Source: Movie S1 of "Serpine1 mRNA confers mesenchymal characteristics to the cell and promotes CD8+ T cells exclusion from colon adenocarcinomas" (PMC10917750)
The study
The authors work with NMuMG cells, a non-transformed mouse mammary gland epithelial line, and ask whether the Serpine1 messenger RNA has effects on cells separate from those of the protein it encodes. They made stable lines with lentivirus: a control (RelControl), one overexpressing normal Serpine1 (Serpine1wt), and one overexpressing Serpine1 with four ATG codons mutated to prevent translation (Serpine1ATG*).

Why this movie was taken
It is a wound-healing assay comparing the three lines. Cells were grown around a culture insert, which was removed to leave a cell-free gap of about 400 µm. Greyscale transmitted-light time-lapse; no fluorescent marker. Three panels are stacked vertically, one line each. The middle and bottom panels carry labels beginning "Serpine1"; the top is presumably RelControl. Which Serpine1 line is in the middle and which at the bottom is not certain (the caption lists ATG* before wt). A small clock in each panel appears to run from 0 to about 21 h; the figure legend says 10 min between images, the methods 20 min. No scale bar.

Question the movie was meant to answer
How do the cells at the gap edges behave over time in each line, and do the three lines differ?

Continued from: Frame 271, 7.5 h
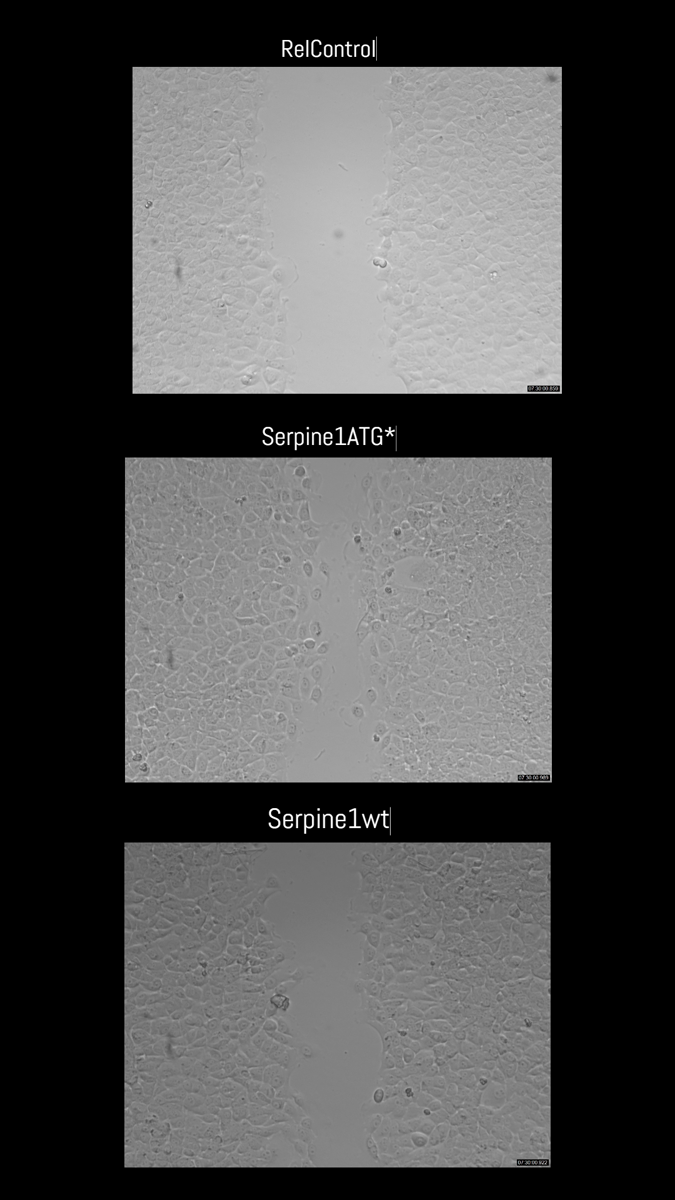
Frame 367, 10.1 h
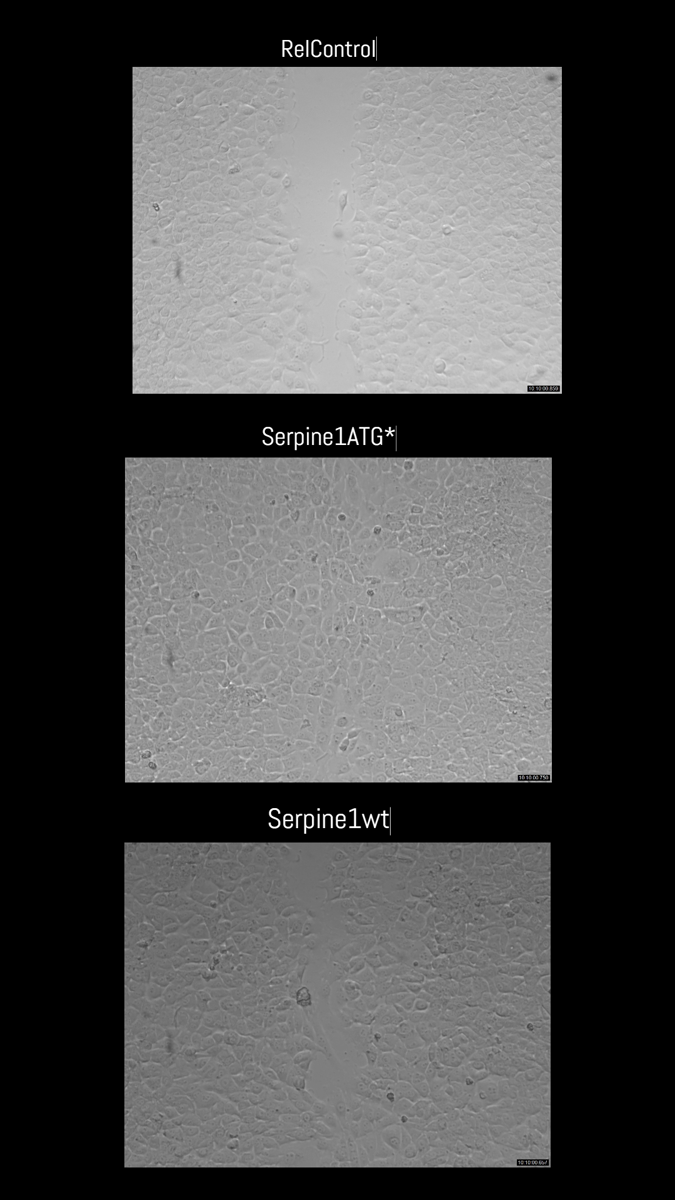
The Serpine1ATG\* sheets have met and are rebuilding a continuous epithelium. Thin lamellae from both sides overlap from about 8 h, cell bodies interleave by about 8.8 h, and no open substrate is evident soon after 9 h. Many cells first lie stretched along the seam, and by 10.1 h polygonal cells cover most of it. Contact probably quenches Rac-driven protrusion while new cadherin junctions form, though junctions are not labelled here.

Serpine1wt has narrowed to a strip with open pockets. A very flat, elongated cell that protruded early in this interval spans the strip diagonally by about 8.5 to 9 h, and the fronts have joined beyond it. The angular body, formerly almost stationary, is carried gapward by about 45 µm and halts near 9.3 h, so advancing cells are probably moving it until flat cells bridge the strip.

Division continues alongside migration. In wt, rounded border cells become paired daughters, two pairs by 8.2 h and another by 9.2 h, and in ATG\* two rounded seam cells become pairs by 9.0 h.

RelControl speeds up, losing about half its remaining gap, but stays open throughout. The order ATG\*, wt, control strengthens, still from one field each.

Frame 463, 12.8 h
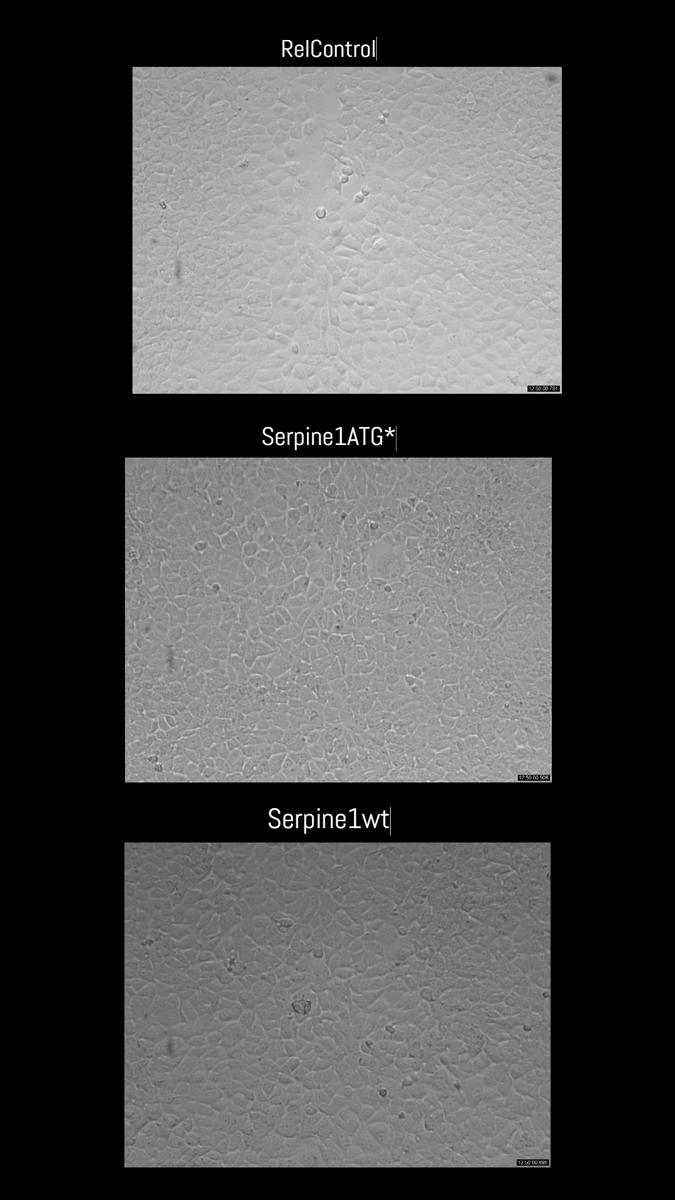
All three lines have now largely replaced migration with rebuilding of the epithelium, still in the order ATG\*, wt, control. In Serpine1wt, flat cells cover the last pockets by about 11 to 11.2 h. The angular body stays where it halted, then recoils by about 15 µm away from the seam near 12 h and starts back, as could happen when opposing sheets block each other and their pulls shift. Pairs of round cells appear at 11.2 h near the seam and at about 11.7 h beside the angular body and soon flatten, so these are probably daughters after mitosis.

RelControl has not stalled: its lower fronts join by about 12 h, with cells elongated along the seam, and the upper pocket is almost covered by 12.8 h. Its difference is a delay of about 1.5 h behind wt and nearly 4 h behind ATG\*. The bright round cells at its seam include clear divisions, with single rounded cells becoming pairs near 11.3, 12.2 and 12.8 h.

Serpine1ATG\* seam cells, elongated at 10.6 h, are now mostly polygonal, consistent with maturing junctions and relaxing shapes. The giant flat cell, stretched during migration, has also shortened and rounded, and several nucleus-like bodies show in its centre.

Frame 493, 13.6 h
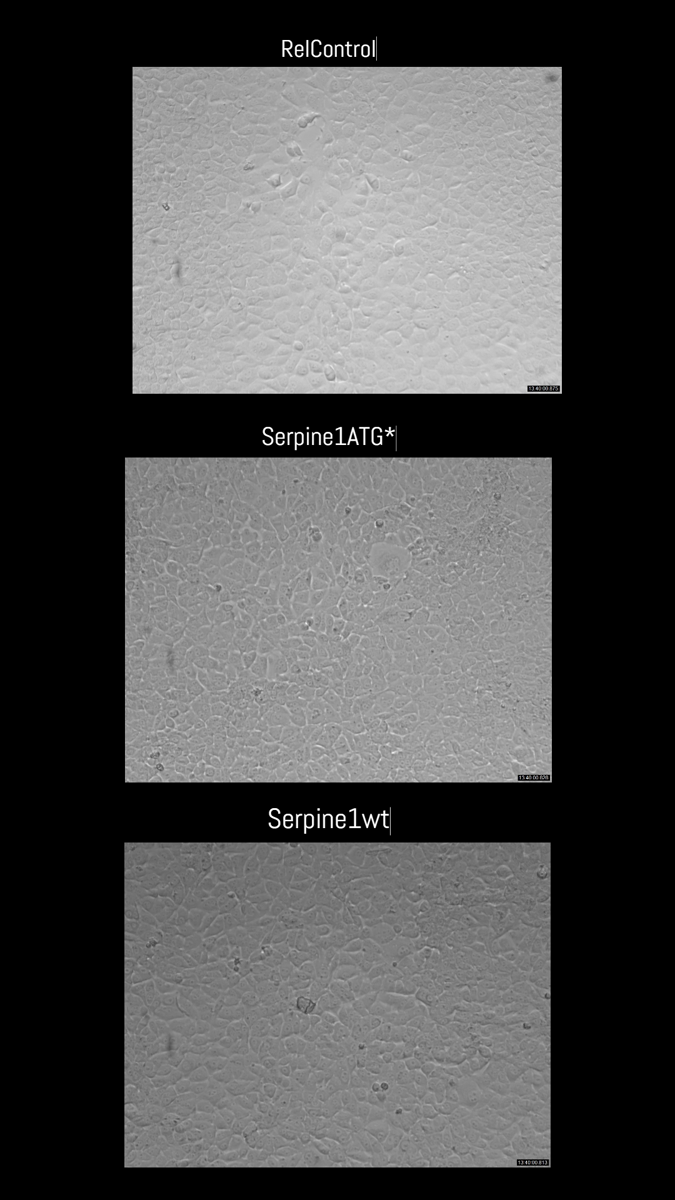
RelControl is now completing closure, and cells beside its last upper pocket are dividing in a cluster. Bright, raised cells there round up, become pairs at about 12.8, 13.0 and 13.2 to 13.5 h, and flatten again. As some round up they pull back from the thin sheet and leave smooth clearings beside them, so small openings briefly return while the pocket fills. Cells along the lower seam lose their stretched shapes and become more polygonal, as expected when opposing edges join and traction relaxes.

Serpine1wt is still adjusting after contact. Cells on both sides continue to converge at a few micrometres per hour and the angular body creeps slightly toward the former gap, so the sheet is probably compacting at the seam. One cell keeps a long, thin tail between neighbours, suggesting continued rearrangement. Beside a persistent dark body, a cell rounds up by 13.2 h and splits into two round bodies by 13.5 h, most likely a division next to a dying or loose cell.

Serpine1ATG\* remains continuous. Its giant flat cell, with a smooth margin and several nucleus-like bodies in a granular centre, now stands out among polygonal neighbours. Having travelled with the sheet, it is not a stationary fluid-lifted dome.

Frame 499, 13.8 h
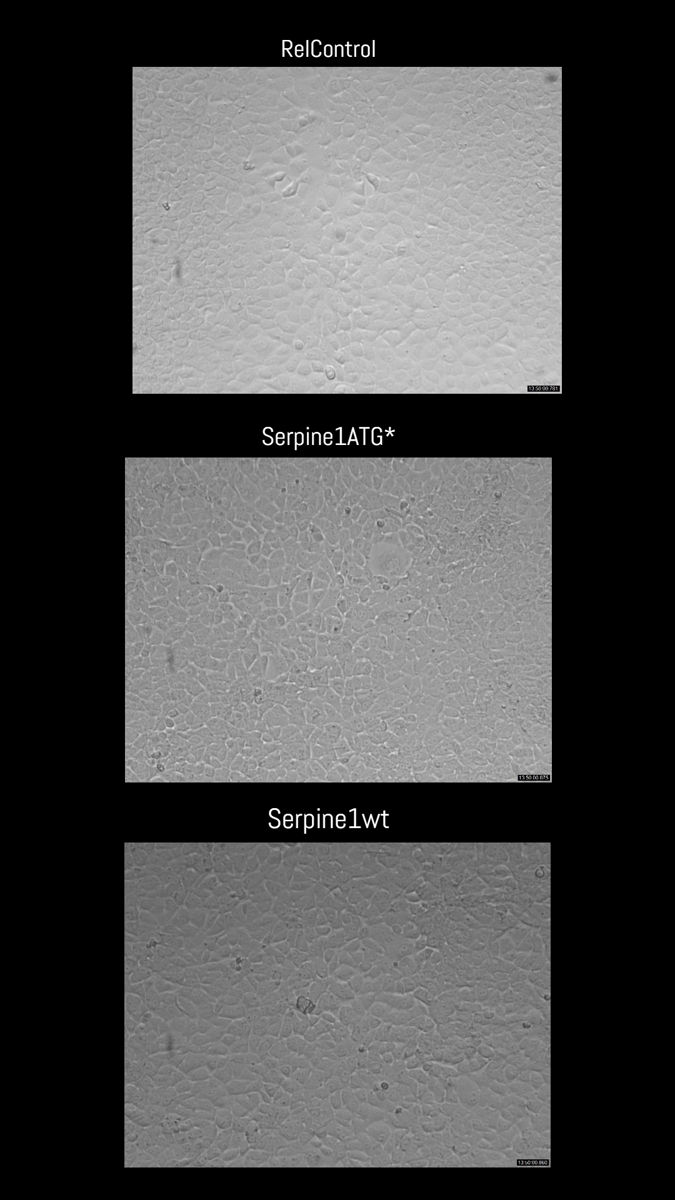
All three sheets stay essentially continuous, and ten minutes brings little migration. Most change comes from divided cells flattening again. In RelControl, two rounded bodies beside the last-closed pocket, paired at 13.5 h, now lie lower and broader, as daughters do when they respread. A few angular cells on either side of the seam have instead pulled in beside small smooth clearings, probably contracting or entering mitosis themselves.

In Serpine1wt, the two bodies that appeared beside the dark body at 13.5 h fade into the sheet while the dark body stays. That fits daughters flattening next to a dying or loosely held cell. In Serpine1ATG\*, a few small round bodies near the seam become less distinct, which could be flattening or loss of loose material.

The amount of change is no greater than in neighbouring intervals, so no shared disturbance needs to be invoked. The giant ATG\* cell keeps its position and outline, and its centre again shows what look like several nuclei, though DNA is not labelled.

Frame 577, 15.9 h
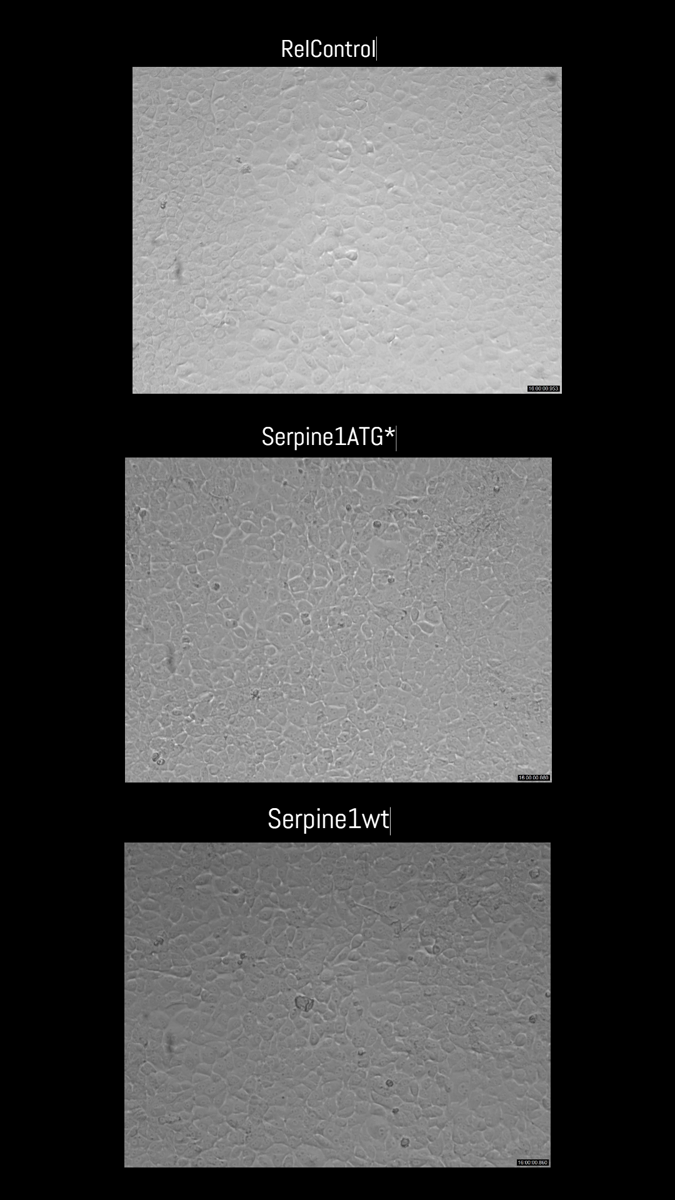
All three sheets are settling as continuous epithelia, and cells now mostly rearrange locally rather than advance. In Serpine1wt, the angular body holds its position and the two sides no longer converge after about 14 h, so the compaction that still crept it inward has ended. A small dark body across the seam instead drifts away from it by more than 25 µm while others barely move, as expected when neighbours jostle without a shared direction.

Also in Serpine1wt, a patch of cells becomes raised and bright-edged from about 14.5 h, perhaps through local crowding or contraction. A thin, kinked thread appears beside it within one ten-minute step at about 15.3 h and then stays. Such a sudden arrival suits a fibre settling on the cells better than a stretched cell edge. No cell visibly leaves or divides there.

RelControl loses its last angular bodies by about 14.2 h, and cells continue to divide: rounded cells become pairs near 14.3 and 14.5 h before flattening. Turnover therefore goes on after the gap has closed. In Serpine1ATG\*, the giant cell stays in place with its outline still traceable.

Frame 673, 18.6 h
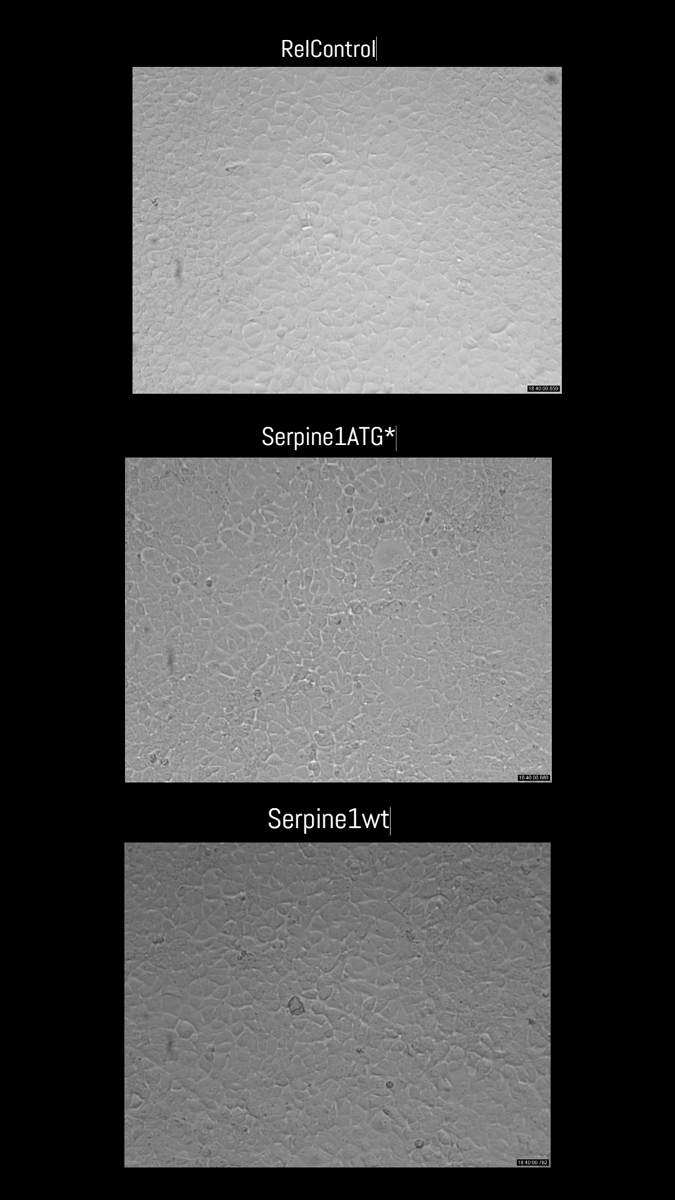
All three lines remain closed epithelia, and their cells now mostly swap neighbours and change shape locally. In RelControl the two sides also drift slowly apart, at only a few micrometres per hour, perhaps as the crowded seam relaxes; neither Serpine1 sheet shows a comparable flow. In Serpine1wt, cells near the former gap become lens-shaped around 17.2 to 17.7 h, and by 18.6 h a long, sinuous cell border runs from the angular body. Some local traction or shear therefore probably persists within the crowded sheet, while the body itself shifts only slightly. The kinked thread nearby keeps its shape as it moves with the cells, as a stiff fibre would.

RelControl cells divide repeatedly near the former seam: rounded cells become pairs by 16.8, 17.3 and 17.8 h, and a larger cluster rounds up at 18.2 to 18.5 h. The sheet then looks flatter and more even.

In Serpine1ATG\*, a rounded cell near the former seam at 17.0 h is followed by two round bodies at 17.3 to 17.7 h that then flatten, probably another division. Other raised cells gather there, through crowding, division or extrusion. The giant cell is still distinct.

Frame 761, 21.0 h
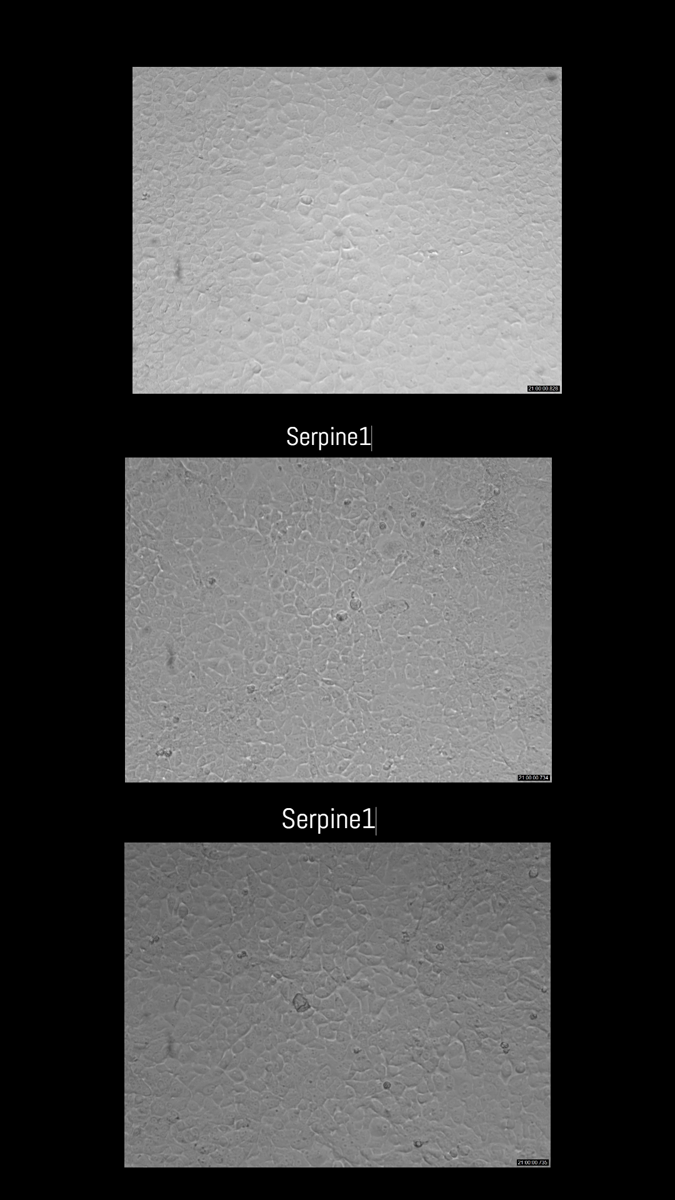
All three lines end as closed epithelia maintaining themselves through local rearrangement and turnover. In Serpine1ATG\*, a rounded cell near the former seam at 19.0 h is replaced by two small, adjacent round bodies at 19.4 h, no longer distinct by 19.8 h: probably mitosis followed by daughters flattening. Nearby, another raised cell stands out from about 18.8 h and stays rounded or pear-shaped to the end beside a dark body, better suiting extrusion, death or loose attachment. In RelControl, an oval cell at 19.0 h becomes a pair at 19.3 h and has flattened by 19.5 h, so division continues there too.

The giant ATG\* cell now covers less substrate than it did soon after closure, about 60 µm across instead of nearly 80, perhaps because neighbours crowd it as cells are added. A curved, swirled contour sharpens in a distant part of that sheet, perhaps a fold or fluid-lifted dome. In Serpine1wt, the sinuous border fades while the angular body barely moves, suggesting local strain relaxed.

Both Serpine1 lines closed before control, ATG\* first, consistent with an effect of the RNA itself. One field per line, without a protein measurement or separation of migration from proliferation, cannot establish it.

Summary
In all three NMuMG lines, losing neighbours on one side turns quiet edge cells into migrating ones. The borders are nearly straight at 0 h; small lamellipodia stand out in RelControl and Serpine1ATG\* within ten minutes, in every line by about 0.3 h, and persist by 1.5 h, presumably through Rac-driven actin and new integrin adhesions. The sheets already follow by about 2 h. In each line front cells move fastest and deeper rows more slowly, so motion spreads backward, as in other epithelia (PMC5990758), probably because pull travels through junctions while crowding eases. Divisions add cells in all three lines: border or seam cells round up, appear as pairs and flatten within about half an hour.

At 7.5 h roughly half of RelControl's gap remains, about a third of Serpine1wt's and a fifth of Serpine1ATG\*'s. ATG\* edges interleave by about 8.8 h and close soon after 9 h. Serpine1wt closes by about 11.2 h and RelControl around 12.8 to 13.6 h. After contact, stretched seam cells become polygonal, consistent with contact-suppressed protrusion and renewed cadherin junctions. From then to 21 h the sheets stay continuous, with local rearrangement and division replacing directed movement.

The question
The movie answers how the edges behave clearly, and whether the lines differ only partly. Edge cells in each line protrude, lead collective advance, divide and rejoin. Gaps at 0 h agree within about 10%, ATG\*'s being narrowest, and closure runs ATG\*, then wt, then RelControl. From 4.8 to 7.5 h each front advances at roughly 24, 22 and 14 µm/h respectively, taking the gap as 400 µm at the start, so the head start does not explain the order.

Faster closure with the ATG mutant suggests that the RNA can act without PAI-1 protein. The study's other movies point the same way: cells lacking Serpine1 close more slowly than their control, and adding back wt or ATG\* speeds closure. One field per line cannot establish this, and the movie shows neither RNA nor protein levels, nor how much division contributes. The ATG\*–wt difference is less secure.

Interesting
1. The lines protrude at similar times and close equally fast until about 2.2 h; speeds separate between 2.2 and 4.8 h, and RelControl speeds up after about 7.5 h. Serpine1 RNA may affect traction or follower movement more than protrusion onset. Confidence is moderate to high for the timing in this movie, low for the cause. Test with replicate cell tracking, traction microscopy and a proliferation block.

2. At 7.5 h ATG\* edge cell bodies stand apart within very thin lamellae, whereas RelControl's front is compact. They are probably more spread, not detached. Control cells in another movie of the study show similar fronts, so the form is not specific to ATG\*, and weaker junctions are not shown. Confidence is moderate for shape, low for mechanism. Image membrane, E-cadherin and vimentin.

3. A giant flat cell in ATG\* can be followed from 0 to 21 h. It is carried some 160 µm or more with the sheet, stretches to about twice its length during migration, rounds after closure and later shrinks, so it acts as a natural gauge of pull and crowding. Its centre seems to hold several nuclei. Confidence that it is a cell and not a dome is high, in multiple nuclei moderate. Membrane and DNA labels would settle it.

